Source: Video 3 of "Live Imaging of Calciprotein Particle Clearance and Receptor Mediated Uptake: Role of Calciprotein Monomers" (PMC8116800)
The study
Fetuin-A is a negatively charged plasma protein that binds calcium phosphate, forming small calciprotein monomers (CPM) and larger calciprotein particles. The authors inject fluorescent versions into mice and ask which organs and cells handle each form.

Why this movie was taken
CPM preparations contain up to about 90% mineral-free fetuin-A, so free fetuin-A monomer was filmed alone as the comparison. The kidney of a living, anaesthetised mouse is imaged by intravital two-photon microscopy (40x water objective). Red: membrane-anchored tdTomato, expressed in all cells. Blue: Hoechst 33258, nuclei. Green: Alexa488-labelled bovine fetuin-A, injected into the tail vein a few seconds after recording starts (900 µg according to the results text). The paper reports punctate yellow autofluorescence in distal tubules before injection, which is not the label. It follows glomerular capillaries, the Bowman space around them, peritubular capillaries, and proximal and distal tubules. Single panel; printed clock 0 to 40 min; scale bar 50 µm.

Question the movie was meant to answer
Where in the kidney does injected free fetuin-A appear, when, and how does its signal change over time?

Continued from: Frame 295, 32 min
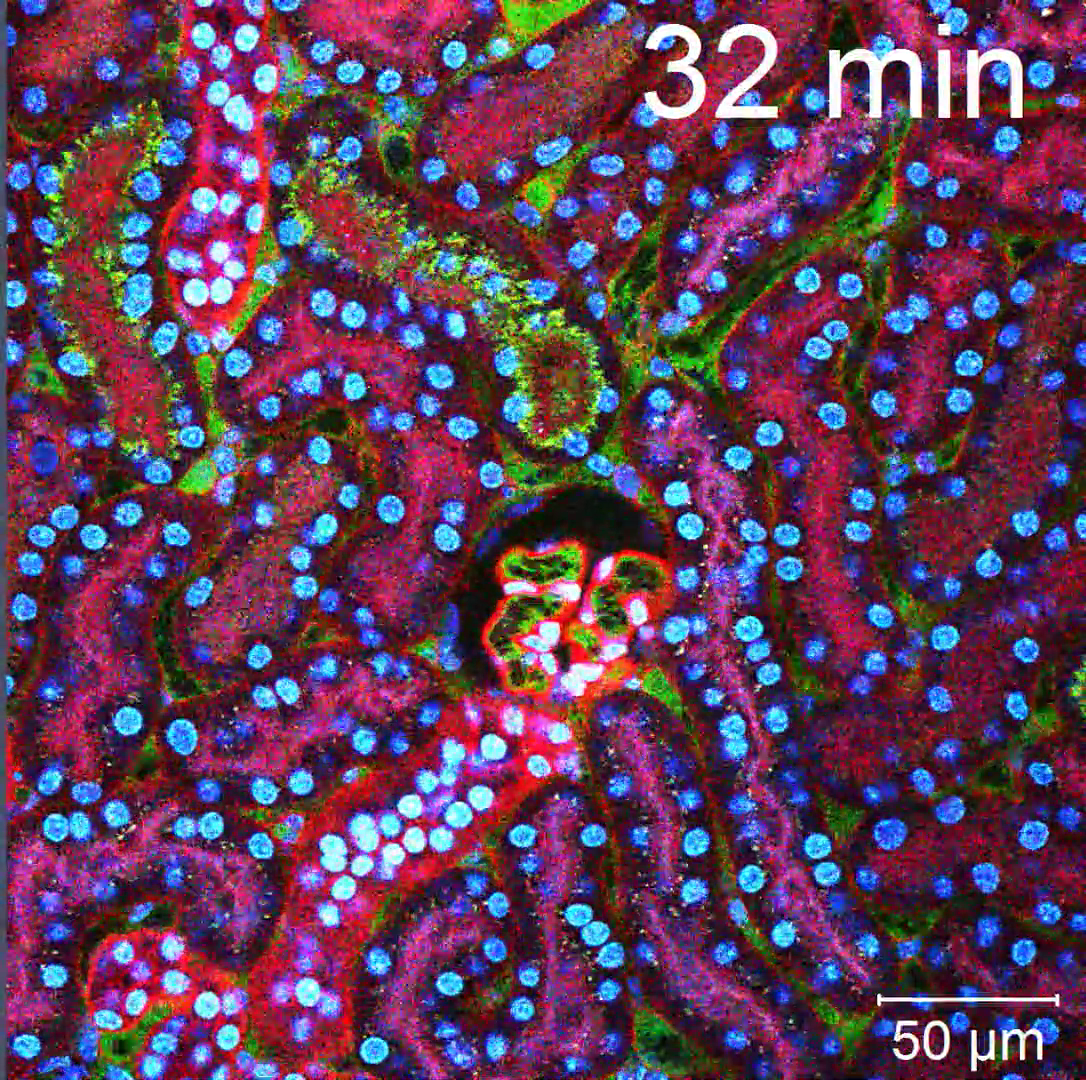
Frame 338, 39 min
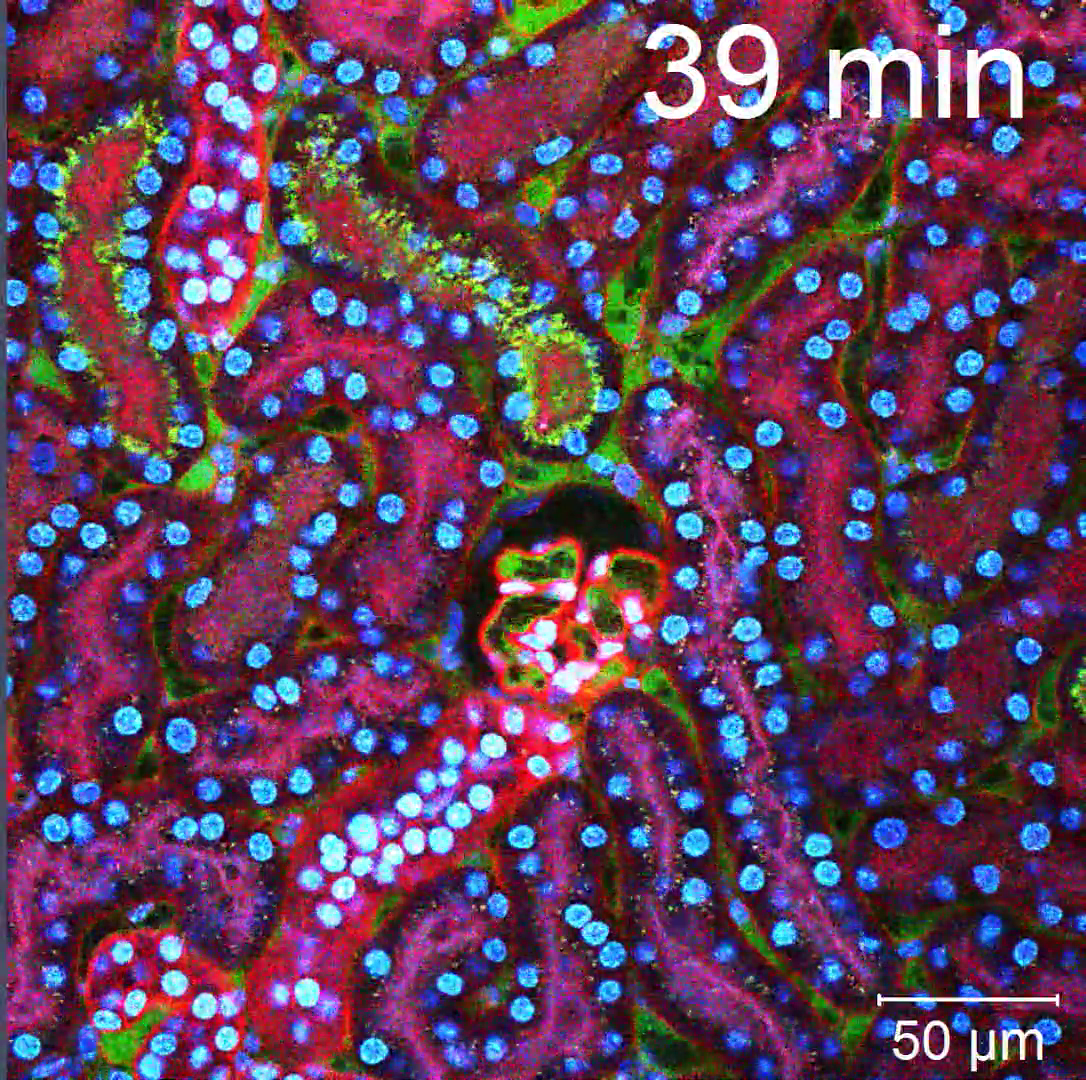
The early proximal tubule keeps its captured fetuin-A and probably adds a little more while its lumen continues to close. Neighbouring nuclei and glomerular loops hold nearly still, so this is a better test than earlier intervals: tdTomato-rich brush border gradually condenses into a narrower, brighter core in the upper-left tubule and in the one above the glomerulus. This supports real easing of luminal distension.

As the lumen narrows around largely fixed nuclei, the cells probably become taller, and their grains now form a coarser, somewhat thicker band that extends toward the lumen. That thickening may therefore combine slow continued endocytosis or endosome fusion with a change in cell shape. The grains remain mostly apical, and no release of label toward the capillaries is evident.

Fetuin-A still fills capillaries and glomerular loops at 39 min, its flicker reflecting blood flow, while Bowman space stays dark. This fits slow retrieval of a dilute leak by early proximal cells from plasma that is still well supplied; the speckled segments still gain no comparable rim.

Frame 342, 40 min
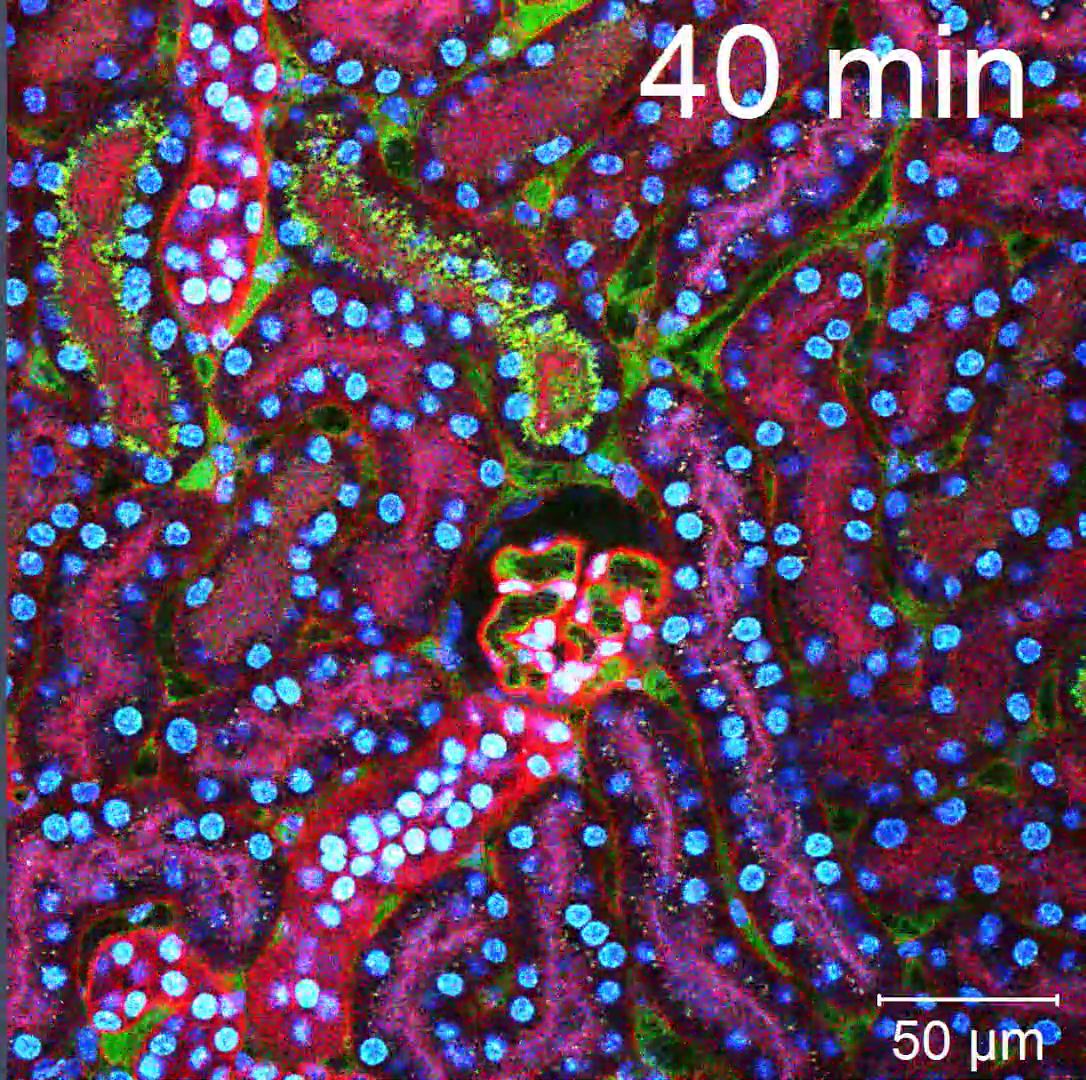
The system has not visibly advanced in this last minute: early proximal cells hold their fetuin-A while plasma still carries it. Coarse grains keep the same apical position around the narrowed lumen above the glomerulus and along the winding segment and upper-left tubule, fitting a vesicle store that turns over slowly on this timescale.

Label in individual glomerular loops and in the vessels beside this tubule brightens and darkens between neighbouring frames, while the nuclei barely move. Blood is therefore still flowing through them, with red cells probably displacing labelled plasma, and a dim vessel in one frame does not show clearance. Averaged over many vessels, plasma label is only about a fifth lower than at 2 min, and part of that may be focus or bleaching.

Bowman space stays dark and speckled segments still lack a comparable rim. Over 40 min the best reading is slow filtration of a dilute fraction, recaptured early in the proximal tubule, after one early pulse of labelled filtrate. One optical plane cannot compare total amounts in plasma and cells, or show whether the captured protein is intact.

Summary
The kidney holds most visible fetuin-A in blood at the glomerular wall, while early proximal cells appear to recover a small filtered fraction. At 0 min, capillary lumens and Bowman space lack label. About 12 s into the recording it enters the glomerular loops and, one to a few seconds later, most peritubular capillaries; both keep it to 40 min, with flicker that fits passing red cells. Bowman space gains no more than a faint early haze that scattered light could explain.

Between about 45 s and 4 min, tubule lumens open one after another. In many, a faint pulse of label arrives with the opening and fades within seconds to tens of seconds. From about 3 min, label collects on the apical side of cells around the lumen above the glomerulus, its winding continuation and the upper-left tubule. It is a grainy rim by 8 min, shifts about 1.3 µm toward the nuclei by 13 min, and is a thick granular band at 40 min. This fits brush-border binding and endocytosis, probably through megalin and cubilin, then vesicle storage. Late on, these lumens close around tdTomato-rich brush border. Plane shifts, brief at 5 and 14 min and longer from 25 to 29 min, limit measurement.

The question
The movie answers where and when clearly, but how much only partly. Fetuin-A appears first in glomerular capillaries, then peritubular ones, within the first 20 s or so, and remains at 40 min. Vessel label falls modestly, by about a fifth between 2 and 40 min and mostly by 11 min; focus and bleaching may contribute. Label is seen in tubule lumens only as the early pulse, so some filtration is directly visible, but the pulse may be dye or fragments rather than intact protein. Apical label appears in early proximal cells from about 3 min, is clear at 8 min and keeps growing to 40 min. Speckled segments, and those with crowded nuclei, gain no comparable band; the specks precede injection. Continued slow filtration of intact fetuin-A followed by reabsorption remains inferred, and one plane cannot give total amounts.

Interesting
1. Only some proximal-looking tubules take up label, although the luminal pulse passes through others. Early segments, which have the greatest endocytic capacity (PMC8988037), may strip the filtrate before it moves downstream, or nephrons may differ. The selectivity is clear; its cause is uncertain. Tracing whole nephrons in 3D with segment markers, and blocking or deleting megalin, would test this.

2. Lumens open in sequence soon after injection and later close. One of the paper's other kidney movies shows lumens opening at a similar time and later refilling, so free fetuin-A alone is probably not required. Injected volume may transiently raise filtration or tubular pressure; anaesthesia or tissue compression could also act. I am confident the change is real, less so of its cause. A vehicle-only injection, and free dye injected alone, with lumen-diameter and filtration measurements would separate these and identify the pulse.

3. The autofluorescent specks flank tdTomato cores resembling brush border, although the paper places them in distal tubules. Other intravital work finds autofluorescence in proximal tubules and not in distal ones (PMC8988037), so they are probably lysosomes of later proximal segments. Confidence is moderate, since a closed distal lumen might look similar. Staining the same region for a brush-border lectin, a distal marker and LAMP1 would decide.

4. A nucleus, probably of a leukocyte, crawls about 11 µm along a glomerular loop between 23 and 27 min, at roughly 3 µm per minute. Such retention and migration is known in uninflamed glomeruli (PMC10909409). A monocyte or neutrophil label would identify the cell.

